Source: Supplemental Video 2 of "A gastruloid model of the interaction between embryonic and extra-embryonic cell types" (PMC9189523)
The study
The authors aggregate mouse embryonic stem cells (ESCs) with extraembryonic endoderm (XEN) cells, 150 ESCs and 50 XEN cells per aggregate, in N2B27 medium, and compare these mixed aggregates with gastruloids made from ESCs only. The WNT activator CHIR99021 is normally present from 48 to 72 h after seeding.

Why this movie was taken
It is one of the live recordings of mixed aggregates during their development, matched by file number and text to the 48 to 72 h period. The ESCs carry mCherry-GPI, a membrane-targeted label; no label is described for the XEN cells in this recording. Left panel: fluorescence in grey, most likely mCherry-GPI. Right panel: most likely transmitted light of the same field. Confocal, 20x objective, in a glass-bottom chamber. The methods state one image every 30 min for 24 h, but the file has 28 frames, so its exact time span is unsure. No clock or scale bar is printed.

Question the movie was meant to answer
Does the arrangement of the labelled cells inside a mixed aggregate change over this period, and if so how and where?

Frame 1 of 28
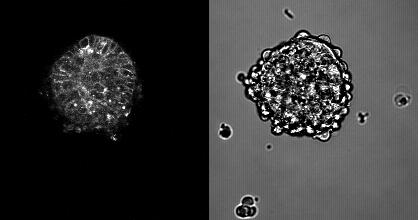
This aggregate combines two partners of the early mouse embryo: ESCs, which stand in for the epiblast, and XEN cells, which stand in for primitive endoderm. In the embryo, endoderm helps lay down the laminin-rich basement membrane that prompts the epiblast to polarise into a rosette (PMC3991392), and also sends signals that shape its patterning. Over 48 to 72 h, CHIR normally activates WNT signalling, which in ESC-only aggregates raises T/Brachyury and lowers E-cadherin, a primitive-streak-like change (PMC9033300). The movie asks how ESCs organise when WNT activation and XEN neighbours act together. mCherry-GPI outlines ESC membranes.

The ESCs already form a compact, roughly spherical mass with a partly epithelial edge. Along the upper and lateral margins, their outlines are elongated and point radially, like columnar cells; deeper cells look less ordered, and no clear lumen is visible. Bright puncta inside may be internalised membrane or dying-cell debris. The lower margin is more ragged, so the order is uneven.

Rounded cells bulge from the surface in transmitted light. Most lie outside the labelled mass, in an unlabelled rim about one bulging cell deep and roughly a fifth of the ESC mass's radius. These are probably XEN cells, perhaps with some loosely attached or dying cells, although a confocal section smaller than the full outline would also leave a rim. A few bulges on the ragged lower margin do carry mCherry-GPI, so ESCs contribute to the surface too.

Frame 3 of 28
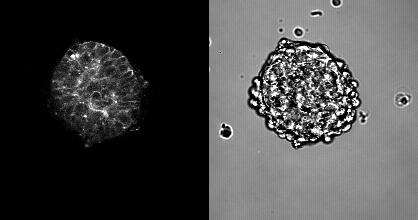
The ESCs keep their epithelial-like order at the rim while membrane contacts deeper in the mass are reorganised. Narrow outlines still run inward from the upper and lateral margins. The scattered inner puncta give way to a few stronger lines, first near one edge and in the lower centre, then as a curved mCherry-GPI-rich contour around rounded outlines in the lower interior.

Because GPI-anchored proteins are enriched on the apical surface of other polarised epithelia (PMC11106487), this contour could mark cell ends gathering into a rosette, a possible step toward a lumen. No open cavity is visible, and membranes folded around a dividing, dying or unlabelled cell could look similar. In the first step the whole aggregate turns by roughly 20 to 25 degrees, yet its inner pattern largely turns with it, so the section is probably similar and the stronger lines are not simply a new view, though some tilt cannot be excluded.

The rounded, weakly labelled or unlabelled surface cells remain around the ESC mass, with a smoother upper edge and clusters at the flanks. Much of their change of place follows the turn of the aggregate, so it does not by itself show that the probable XEN covering is mobile; that covering does look incomplete. WNT's contribution cannot be judged here.

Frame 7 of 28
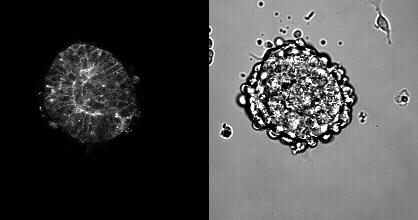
The ESCs are building more continuous tissue polarity. Over this interval the small inner contour gives way to separate mCherry-GPI-rich segments, then a narrow loop, and now a long arc along one flank and across the lower interior. Elongated ESC outlines run between much of this arc and the rim, as in a columnar epithelium with its inner cell ends aligned. That extent makes a single dividing or dying cell an unlikely explanation. If the line is apical, membrane is probably being gathered there, perhaps with a slit between paired lines on the flank. The ESCs inside the arc remain less ordered and no open lumen is evident; a shift in optical section could still exaggerate the change.

Rounded surface cells now stud most of the margin, including the upper edge that had looked smooth. A spindle-shaped cell appears against the aggregate, then crawls away with long processes. It shows no visible mCherry-GPI, so it may be a motile XEN cell, though it could lie outside the confocal plane.

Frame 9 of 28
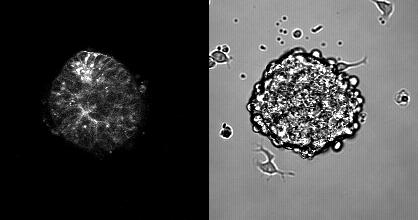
The ESCs are now arranged around separate foci rather than one continuous inner surface. The long mCherry-GPI-rich arc breaks up: its flank portion fades, and its lower part shortens into a star-shaped focus with narrow ESC outlines radiating from it, as in a rosette whose apical ends meet at a point. Near the upper rim, bright patches around rounded outlines gather into a cluster, with wedge-like ESCs fanning between it and the margin. This may be a second apical focus, but its coarse, punctate signal would also fit dying cells or internalised membrane. No lumen is evident at either site. My earlier reading of increasingly continuous polarity now looks too strong, though a rolling aggregate could also bring a different section into view.

At the surface, a branched cell touching the lower margin separates from it, while another extends a long process from the upper flank. Both lack visible mCherry-GPI and are probably motile XEN cells, so the outer population is losing cells to the glass; no cell is seen returning here.

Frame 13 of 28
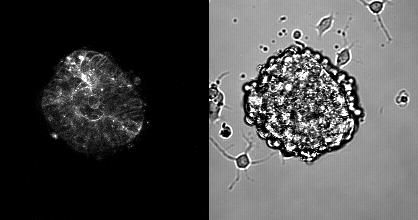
The ESCs again share an inner boundary: the star-shaped focus spreads into an arc, then a nearly closed, mCherry-GPI-rich ring around the centre. Narrow ESC outlines radiate from it toward both flanks, as expected if cell ends are aligned around a common, probably apical, surface. Rounded outlines persist inside, so this is not a clear lumen; the core could hold unpolarised ESCs, dying cells or a small space with cells in it. The upper cluster lengthens into a streak reaching the ring, which weakens my reading of two separate foci, although a changing optical section could also link them. The upper flank flattens, making the ESC mass less round, too slight to call axis formation.

A probable XEN cell leaves that flank, trailing a long tether, then rounds up; next, two spindle-shaped cells occupy the area. It may have divided, or a second cell may have emerged. The detached cell below extends a long process back toward the aggregate.

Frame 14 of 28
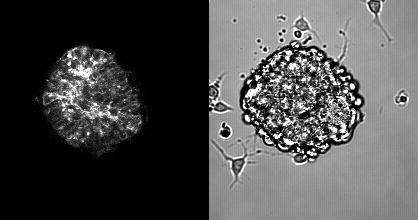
The ESCs no longer show a closed inner boundary. In one frame interval the smooth mCherry-GPI ring and the rounded outlines it enclosed give way to a coarse, patchy band, which runs from the upper cluster along one flank and across the lower interior. Replacing an organised inner surface throughout the mass this fast is unlikely. The labelled mass also becomes about 1.4 times brighter in the same step, too quickly for new reporter protein, while its outline hardly changes and cells and debris on the glass stay equally sharp. A roll or depth change that makes the section graze membrane-rich cell ends, or a changed detection setting on top of it, explains this better than a shift of the whole field. Real folding of apical membrane or dying cells could add to the patches. Radial ESC outlines are now faint, and no lumen is evident, so the ring in my last note cannot be taken as a stable structure.

Outside, the spindle-shaped probable XEN cell touching the upper flank no longer has a visible body there, but a long process still projects from the aggregate. It may have rejoined the surface, or simply be hidden at the edge. The lower cell keeps its process against the aggregate.

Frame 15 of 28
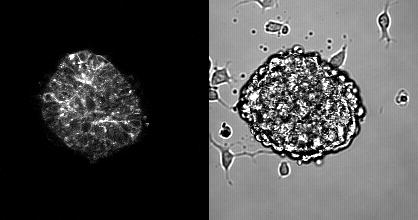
The ESCs still have inner polarised surfaces, but as separate segments rather than one boundary. The coarse band resolves into a thin, straight mCherry-GPI-rich line running across the lower interior toward one flank, plus a short bar within the upper cluster, and narrow ESC outlines reappear at the rim. Such a quick return of sharp lines supports a changing section over real loss of order. The straight line could be apical faces pressed together, but no open lumen shows, and whether the two segments join out of plane is unknown.

The probable XEN cell at the upper flank has its body outside again, lying along the process that had remained projecting. It had therefore not settled back into the surface; it was more likely hidden at the edge or drawn in briefly. Below, a compact cell now lies just free of the lower margin, probably the one bulging there before. That margin is smoother, and the branched cell keeps one long tether to it.

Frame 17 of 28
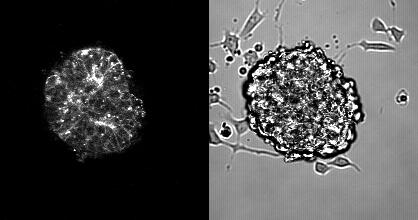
The ESCs hold two inner foci across all three frames, even as the surrounding pattern changes. The upper cluster opens into a branched, mCherry-GPI-rich star with narrow ESC outlines fanning to the upper rim. The lower line shortens into a bar, with a second fan reaching the lower margin; its tilt largely follows a turn of the whole aggregate by about 15 degrees. Each fits ESCs gathering probable apical ends in a local rosette. This persistence through the turn revives the two-focus reading I had weakened at the ring stage, and radial outlines make debris alone a poor explanation for the upper site. The foci could still join out of plane, and neither shows a clear lumen. A shallow notch appears on the flank between them, too slight to call lobing, and small mCherry-GPI-bearing bodies line the surface there, so some of the flank bulges are ESCs or their debris.

Probable XEN cells keep dispersing, and several more spread cells now occupy the glass beside the upper half. The upper-flank cell detaches and elongates farther out, leaving thin trailing processes. Below, a cell bulging from the margin is followed by two cells lying beside it, so a second has probably emerged, though division is possible. A distant single cell becomes a touching pair, suggesting division on the glass.

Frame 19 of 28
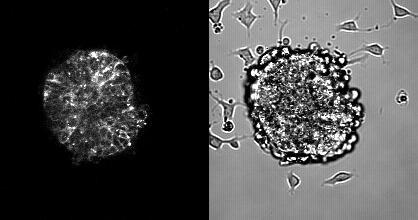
The ESCs keep the upper polarised site but lose the lower one from view. The upper mCherry-GPI-rich star persists, then draws out into streaks running toward the neighbouring flank. The lower bar fades and gives way to a mesh of rounded ESC outlines near that flank. Regional reorganisation is possible, but outlines shift across the whole mass, so a changing section probably contributes; persistence of two foci is now less secure.

Below the flank notch, where only small labelled bodies lined the surface before, rounded cells with mCherry-GPI outlines and bright puncta now protrude, and the notch looks deeper in transmitted light. These ESCs may be extruding, dying or simply bulging. Elsewhere most surface cells still lie outside the label, as expected of XEN cells.

Outside, both cells below lose contact with the aggregate and elongate. The touching pair separates but stays joined by a thin beaded thread, which strengthens the case for division, though adhesive processes could look similar.

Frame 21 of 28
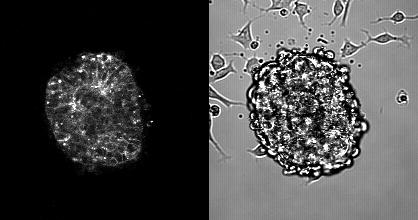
The ESCs recover a clearer radial arrangement in the upper half of the mass. The upper mCherry-GPI-rich site tightens into a focus with narrow outlines fanning to the rim, and a second focus strengthens toward the opposite flank, linked to it by a faint arc around a weakly labelled core. This fits probable apical ends gathering at neighbouring sites on a shared inner surface, but the core is not a proven lumen and a changing section may bring the arc into view. The lower ESCs remain a mesh of rounded outlines, so the lower focus has not returned.

The protruding ESC cluster shrinks to a few puncta and its notch largely disappears, so neither looks like a lasting lobe; retraction, shedding or rotation are all possible. The outline becomes slightly oval, too little to call axis elongation.

Probable XEN cells may now be rejoining: no free cell remains below, while a tapered cell touches the lower flank and a process projects from the lower margin. The enlarging or shifting aggregate could instead have covered them.

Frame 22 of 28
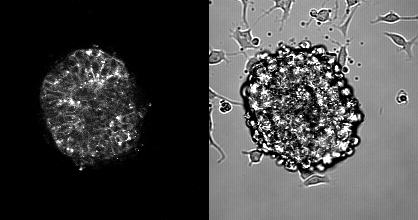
The ESCs keep their two upper polarised sites for another frame. The upper mCherry-GPI-rich focus still gathers narrow outlines from the rim, while the flank focus broadens into a short streak with elongated ESCs running out to the margin. Similar outlines now extend lower along that flank, consistent with columnar cells directing probable apical ends inward. The arc joining the sites is less distinct, and the weakly labelled core remains unproven as a lumen. On the opposite lower flank, coarse bright patches replace part of the rounded mesh; these could be dying cells, internalised membrane or newly sectioned cell ends, since the aggregate has also shifted.

Outside, a spread cell now lies below the lower margin, still attached, where only a process projected before. The lower-flank cell exposes more of its body, so my suggestion that probable XEN cells were rejoining there looks wrong: they were more likely covered or are emerging again. At the upper flank, however, a nearby free cell has moved against the aggregate and elongated along it, so contact can also be gained.

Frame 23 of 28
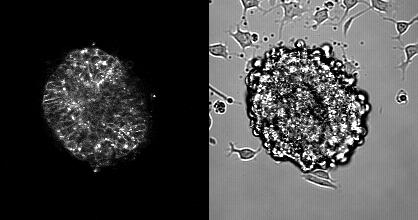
The ESCs now show columnar order around more of the mass. On the flank with the second focus, narrow parallel outlines run inward from the rim to a diffuse mCherry-GPI-rich zone, as expected of epithelial cells directing probable apical ends inward. The upper focus draws out into an oblique streak toward the opposite flank. Below that flank, the coarse patches largely resolve into fine, partly radial outlines, so dying cells now seem a weaker explanation there than newly sectioned membrane. The core stays weakly labelled but filled with faint texture, so a lumen is still unproven. The labelled area also widens on that side, and a one-frame change this broad probably includes rolling or a shifted section.

Probable XEN cells continue to leave: the lower-flank cell pulls its body away on a thin tether, and two elongated cells now lie side by side beneath the lower margin, the second having been partly covered. The upper-flank cell flattens against the aggregate, without clear evidence of incorporation.

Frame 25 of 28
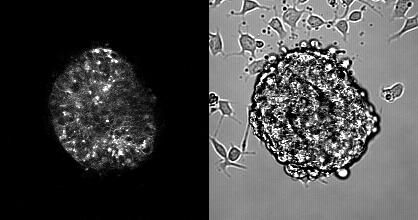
The ESCs briefly extend their columnar order, then lose it from view. At first, narrow outlines line both flanks and point toward a weakly labelled core, as if probable apical ends shared an inner boundary. One frame later most radial outlines fade, leaving scattered mCherry-GPI-rich puncta, a small remnant near the upper focus and coarse patches at the upper rim and opposite lower flank. Dismantling that much epithelium in one frame is unlikely; a shifted section is the simpler explanation, although the outline itself changes little. The returning patches mean I discounted dying cells or internalised membrane too readily. The labelled section enlarges by about 6% but keeps its oval shape, length about 1.2 times width, so no axis is forming visibly here.

The probable XEN cells keep moving on the glass. The lower-flank cell leaves and joins another, while a thin cell lies along that flank. The cells beneath the lower margin are again mostly hidden, with only processes projecting, so loss from view there does not show reincorporation. A distant tapered cell reaches a rounded body that had lain still on the glass since the movie began, probably a dead cell or debris; one frame later a compact cell, probably the same one, lies against it. The contact could be exploratory or the start of engulfment.

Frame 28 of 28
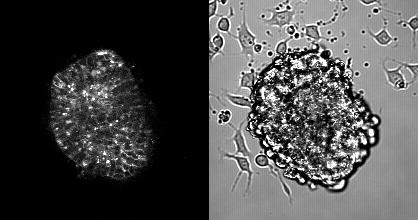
The ESCs regain columnar order that had vanished from view a few frames ago, so that loss was probably a change of section more than a loss of epithelium. A mesh of mCherry-GPI outlines at the lower flank, partly rounded, first opens into a narrow-celled fan. By the last frame, thin outlines run inward along much of that side toward a weakly labelled core, and a short row stands upright at the opposite upper shoulder. Puncta and a bright upper-rim patch persist, so some debris or internalised membrane is likely. The ESC mass ends egg-shaped, about 1.3 times as long as wide, without proven axis formation or a lumen.

Along the lower flank, a rounded cell and a spindle-shaped neighbour come to lie just outside the aggregate. The spindle stretches away while the other stays round, perhaps preparing to divide or losing adhesion. Other probable XEN cells touch the flank. The cell that reached the rounded body spreads with that body held at its edge and moves it along, which shows firm attachment; engulfment is possible, as in other endoderm cells, but not shown.

Overall, ESCs repeatedly show radial, probably epithelial order at the rim, while inner foci change too much between frames, through unknown shares of remodelling and changing section, to map a stable rearrangement.

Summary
Frame times are nominal. At 30 min per frame the file covers about 13.5 h, but its true span is unknown. ESCs stand in for epiblast and XEN cells for primitive endoderm, which in the embryo helps supply the basement membrane that prompts epiblast to polarise into a rosette (PMC3991392).

The ESCs begin as a compact mass with columnar-looking outlines at parts of the rim (frame 1). mCherry-GPI then concentrates inside as an arc (frame 7, about 3 h), a star-shaped focus (frame 9, about 4 h), a near-closed ring (frame 13, about 6 h) and two foci (frame 17, about 8 h). Radial order reappears along the flanks around frames 22–24, fades, and partly returns by frame 28. These inner sites are probably apical, but no lumen is proven. The aggregate turns visibly between frames 1 and 2 and between 15 and 16, and a change of section or detection probably explains the sudden step at frames 13–14. The labelled section grows about 1.5-fold in area and goes from nearly round to about 1.3 times as long as wide.

Meanwhile, cells without visible mCherry-GPI, probably XEN, detach, crawl and sometimes regain contact. Spread cells on the glass rise from none to well over ten, mostly beside the upper half and one flank.

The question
Partly. Labelled ESCs repeatedly show radial order at the rim (frames 1, 7, 13, 22, 23, 24 and 28), and mCherry-GPI-rich inner sites appear as an arc, star, ring or paired foci (frames 7, 9, 13 and 17). From frame 9 to 13 the aggregate barely turns and the star passes stepwise into the ring, which is the best evidence here for real rearrangement. A second recording in the set, with the same panel layout and a smaller, probably earlier aggregate, also ends with wedge-shaped labelled cells around a bright centre. This supports a polarised, rosette-like organisation whose visible arrangement changes. It does not establish a directed sequence: the ring vanishes in one frame (13–14), and radial order fades and returns (25–28), so changing sections contribute.

Labelled and unlabelled cells are mostly separated throughout: the ESC mass sits inside a rim of bulging cells that largely lack mCherry-GPI, as expected if XEN cells cover the outside. This is an arrangement already present at the start, not sorting seen to happen. XEN cells are unlabelled, so identity is inferred, and some surface bulges are ESC-derived (frames 1 and 19). No matched ESC-only control is shown in this movie.

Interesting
1. Cells repeatedly leave the aggregate and spread on glass (frames 9, 17 and 23), and one picks up and carries a rounded body (frames 25–28). Probable XEN cells may lose adhesion to ESCs or prefer the glass, changing the partner ratio. Departure is clear for several cells, but identity is moderately likely, some pairs on the glass probably arose by division (frames 17 and 19), and other spread cells may come from outside the field. Label XEN nuclei, track both lineages, and compare adhesive with non-adhesive chambers.

2. ESCs show several inner foci, sometimes apparently linked (frames 9, 17 and 21). Rosettes may form separately and merge into a shared apical surface. Confidence is low to moderate because only one section is seen. Immobilise aggregates, image full stacks, and stain for aPKC, ZO-1, podocalyxin and laminin, with and without XEN cells or CHIR.

3. The labelled section enlarges roughly 1.5-fold and becomes egg-shaped (frames 1 and 28), gradually and from the middle of the movie onward. If depth grew in proportion, volume would rise about 1.8-fold, which proliferation could supply, and the shape may precede axis formation. Enlargement is visible, but growth is only probable and an axis is speculative. Measure volume, division and death, and follow a T/Brachyury reporter in three dimensions.

